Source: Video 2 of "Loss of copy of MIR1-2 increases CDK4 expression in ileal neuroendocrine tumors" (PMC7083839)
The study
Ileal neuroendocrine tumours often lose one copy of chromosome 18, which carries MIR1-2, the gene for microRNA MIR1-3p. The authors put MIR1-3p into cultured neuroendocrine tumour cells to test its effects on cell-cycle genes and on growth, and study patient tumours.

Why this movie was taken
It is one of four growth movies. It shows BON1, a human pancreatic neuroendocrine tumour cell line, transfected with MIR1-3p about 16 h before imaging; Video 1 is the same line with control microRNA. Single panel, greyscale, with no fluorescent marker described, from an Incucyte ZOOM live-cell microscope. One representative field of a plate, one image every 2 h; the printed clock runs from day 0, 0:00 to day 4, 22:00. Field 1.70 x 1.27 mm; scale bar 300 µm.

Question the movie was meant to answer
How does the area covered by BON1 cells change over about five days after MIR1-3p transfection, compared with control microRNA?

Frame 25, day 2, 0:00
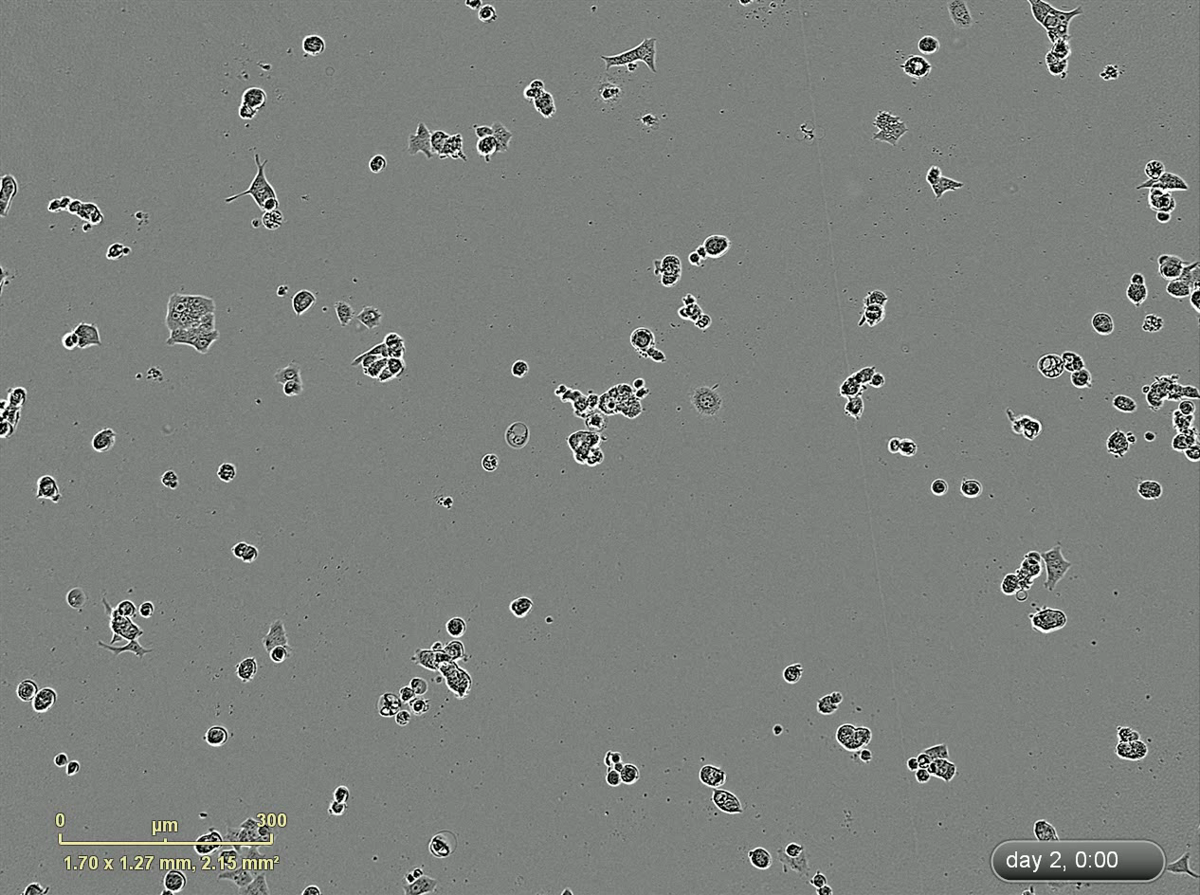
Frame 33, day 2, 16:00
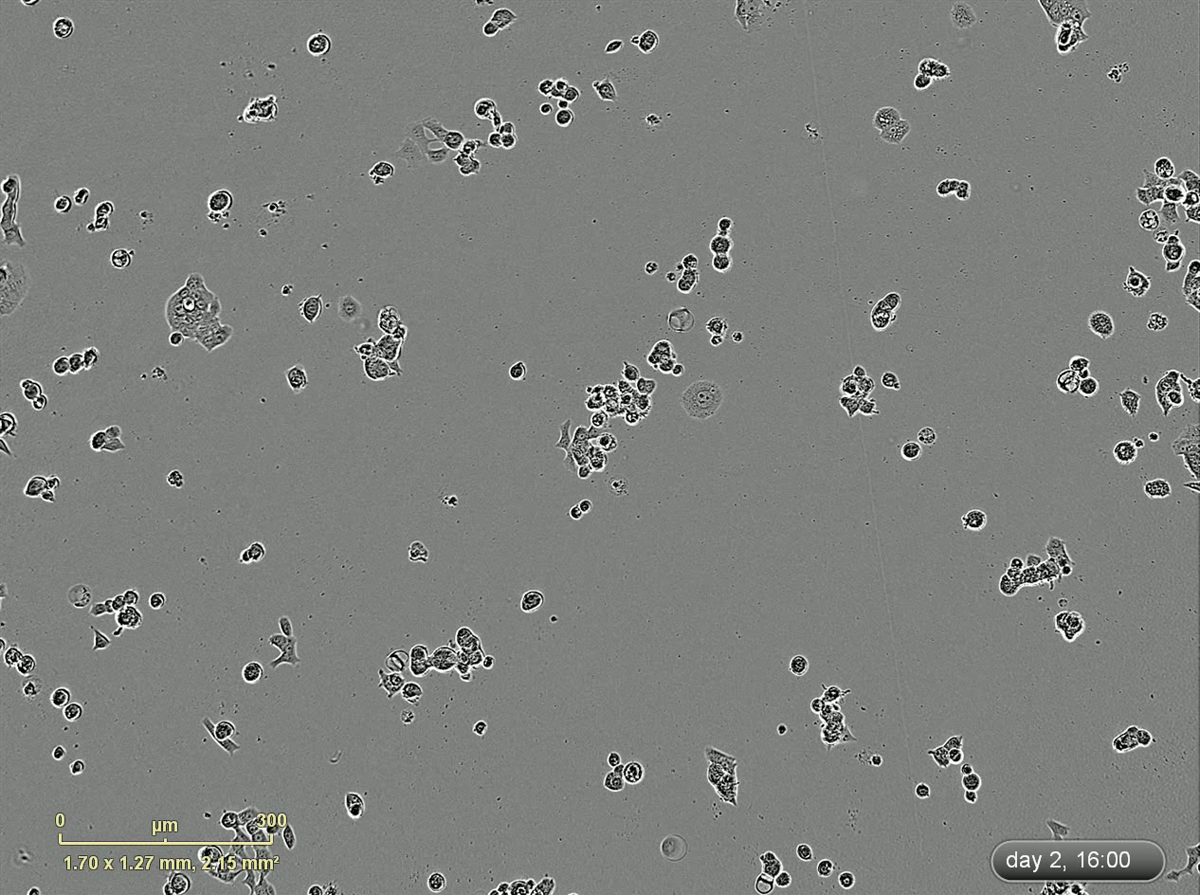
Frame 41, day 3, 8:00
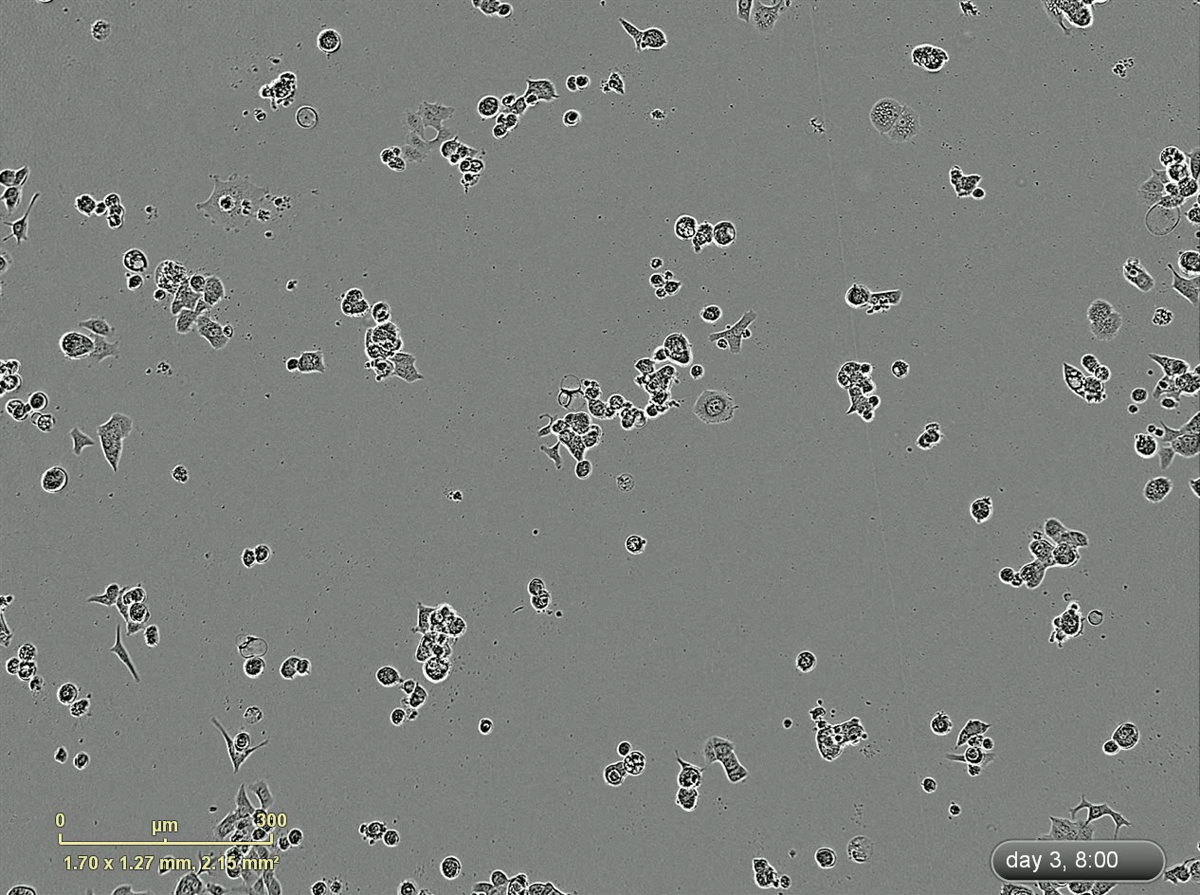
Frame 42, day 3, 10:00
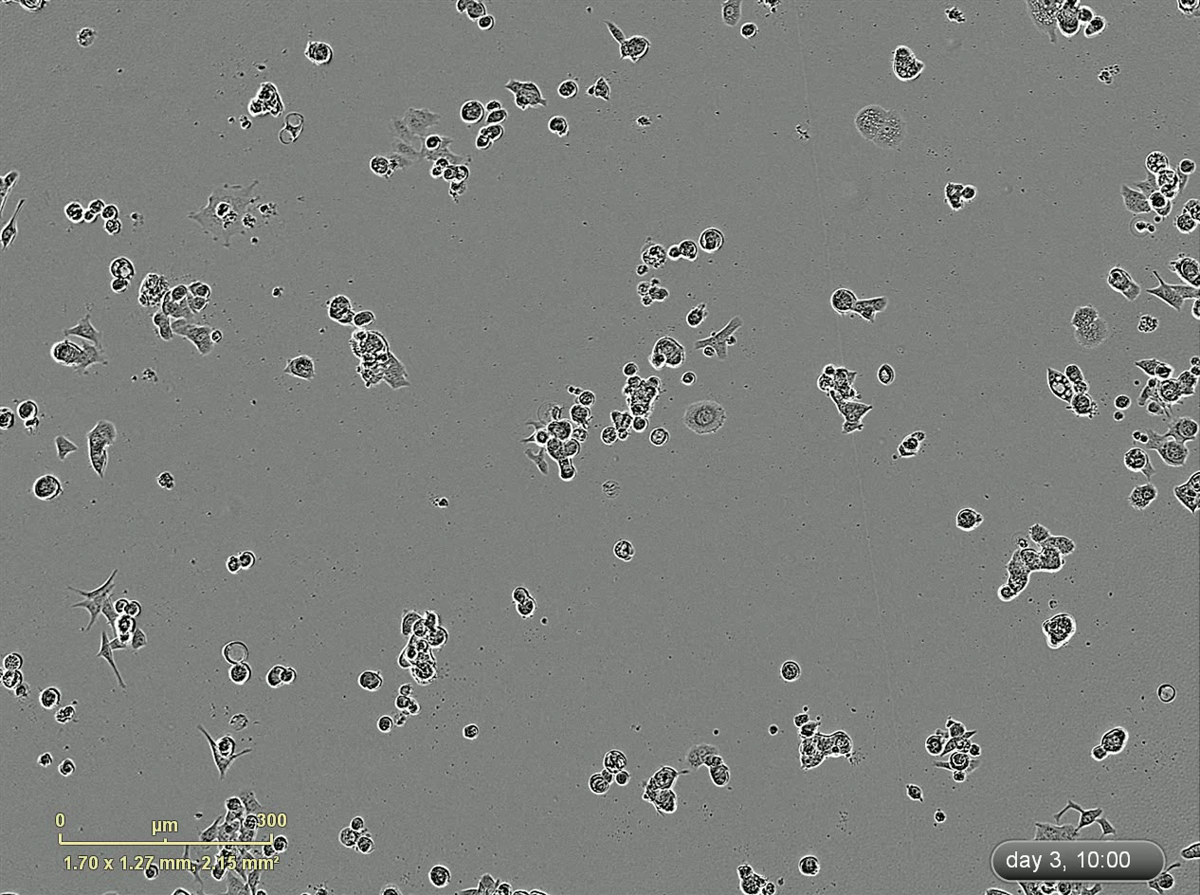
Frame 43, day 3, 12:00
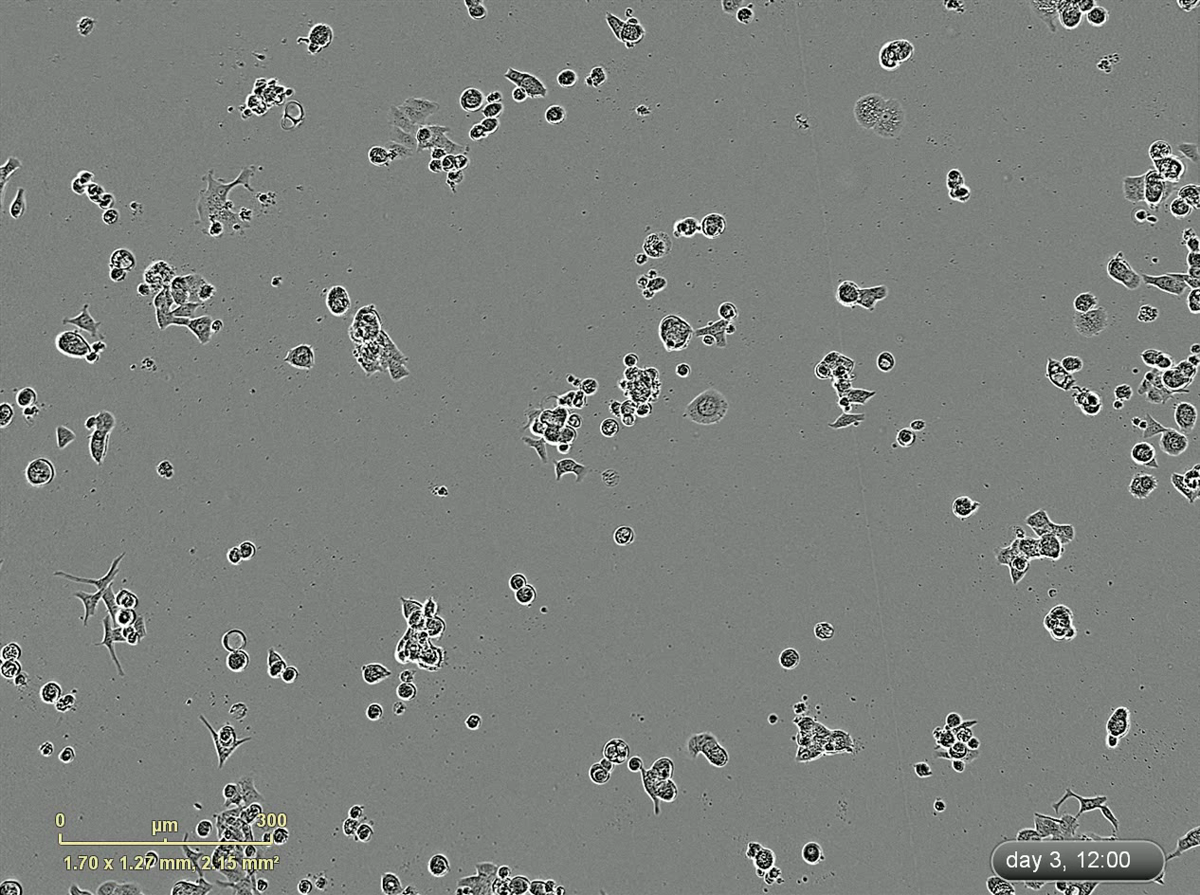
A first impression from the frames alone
One member of a pair balloons and collapses, while its attached partner divides about 32 h later. The frames show a two-body unit by frame 19. One member fills with clear spaces (frames 26-31) and collapses to a small beaded body by frame 33. That remnant appears to stay attached as the 'small companion' through frame 48. The surviving round cell then becomes two similar bodies at frame 49, and these separate and partly flatten by frame 53. It is established that transfected microRNA is delivered unequally and diluted as cells divide. I infer that neighbours, possibly sisters, had opposite fates in the same surroundings. That would fit cell-to-cell differences in dose or damage better than a uniform block or a toxic medium. The long delay and the retained corpse also mean that a dead partner does not stop a cell from dividing. Whether the two were sisters is not shown.

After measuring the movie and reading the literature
One paired cell bursts; its neighbour later divides
In one pair of touching tumour cells, in a dish given the microRNA MIR1-3p, one cell filled with clear bubbles, swelled and collapsed over about 14 hours, while its neighbour stayed intact and split in two about 32 hours later with the remnant still attached.

What could not be tested comes first: there is no microRNA-dose sensor, viability dye, nuclear marker or mock well, and frames are 2 h apart. Cause, mode of death and lineage are therefore inference. The full sequence is one pair, 1 of 2 that I followed.

The event itself is real. Tiling the field located the pair near x 910, y 445. One body shows clear spaces at frame 26, grows from 291 to 826 px by frame 32, and is a beaded 230 px remnant by frame 35, while its partner changes little. The remnant is traceable beside the partner through the division. Between frames 48 and 49 the partner becomes two similar bodies. Summed outlines are about 647 px at frame 49 and 735 at frame 50, against about 620 before and 780 expected for two equal daughters. The frame 49 value is low, as the bodies overlap, but no 620 px cell is left, and no large neighbour lay within about 90 µm. The delay is 32 h. One daughter later carries beads and a clear space, so lasting health of the survivor's progeny is not shown.

Sisterhood is likelier than not, about 60%. One flat cell rounds up by frame 10 and stays compact and blebbing before becoming two-lobed. Against this, a drifter passes at frame 14, total area grows more than simple division predicts, and drifters dock onto cells elsewhere.

In the second pair, one member balloons from frame 49 and the partner stays intact but does not divide before the end. Ghosts are evident in treated BON1, and I saw none clearly in the viewed frames of the other movies, QGP1 with MIR1-3p included. The detector gives no usable rate, and its raw hits were higher in control.

So touching cells can differ in fate, and a collapsed neighbour need not stop division. That does not identify dose. Cell state, uneven division, chance near a threshold, or uniform stress with variable thresholds predict the same pictures. Dividing survivors are expected: treated cultures keep expanding (Fig. 2c) and retain a G2 peak (Fig. 3b).

The source paper reports confluence, CDK4, phospho-RB and G1 enrichment, not death or pair fates, in the passages read. miR-1-induced death with survivors is published by time-lapse (PMC3238347); sister fates under drug are strongly correlated on average (PMC6303304). This is one well-verified example of a known kind.

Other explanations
Causes:
1. Unequal microRNA load (the first reader's choice), about 25%. For: ghosts looked more evident in MIR1-3p BON1 than in control. Against: no dose readout; sisters would begin from a shared dose; no clear ghosts in QGP1 with MIR1-3p.
2. Cell state or an uneven division after prolonged blebbing rounding (f10-25), about 35%. For: the dying body is the smaller, 291 vs 469 px at f26. Against: n = 1, no nuclear marker.
3. Chance near a death threshold in equal cells, about 30%. Fits all frames; not separable.
4. Other, including uniform toxic stress (transfection reagent or medium) with variable thresholds, about 10%. Not excluded; the claim that opposite fates favour dose over toxicity goes too far.
Identity of bodies (overlaps 1-4):
5. The two were unrelated because one drifted in, about 40%. Drifters do attach: a ghost docks at f36-38 and a small cell at f46-47.
6. The second body at f49 arrived rather than being born, about 5%; sizes and isolation argue against it.
7. Imaging artefact, about 1%; neighbours are unchanged.

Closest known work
Nearest opened: PMC3238347 (passages). miR-1 transfection kills nasopharyngeal carcinoma cells in time-lapse; 12% viability at 150 h; some other lines respond and some do not. Same: death after miR-1, with survivors, in live imaging. Differs: classical apoptotic budding; no ballooning or pair fates in the passages read. Left as new: only one described pair in BON1 with opposite fates and a ballooning form of collapse.
PMC6303304 (opened, passages): sister leukaemia cells under vincristine have strongly correlated time-to-death. Same question; differs: drug, and the average result is concordance, which speaks against discordance as a rule.
PMC4461398 (abstract only): fractional killing from variability in a caspase threshold. Same principle; differs: TRAIL.
PMC3118192 (abstract opening only): methuosis, vacuoles then rupture. Similar look; differs: small molecule in glioblastoma, vacuole origin traced.
PMC8811815 (abstract only): uneven lipoplex delivery between cells; background for the dose rival only.

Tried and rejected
The first pair I tracked (x 250, y 555) was not the described one; it balloons at f49-61 and became the half-repeat. A second candidate (x 240, y 680) looked like a ghost on a dividing cell, but the ghost and the extra cell both drifted in, so it is not counted; its ghost seems to re-darken by f53-56, with identity uncertain at the 2-3 frame gaps viewed. The enclosed-hole detector was not usable as a rate: it finds the focal balloon at f32 but only about one of roughly seven ghosts visible at f19; total hits were in fact higher in control (124 isolated-object hits versus 44), because control hits are gaps and smooth areas in spread cells. Watershed failed to split the pair at f37-42 (38-39 and 41-42 wholly), 45-48 and 51-52; remnant subtraction was used for f48-50.

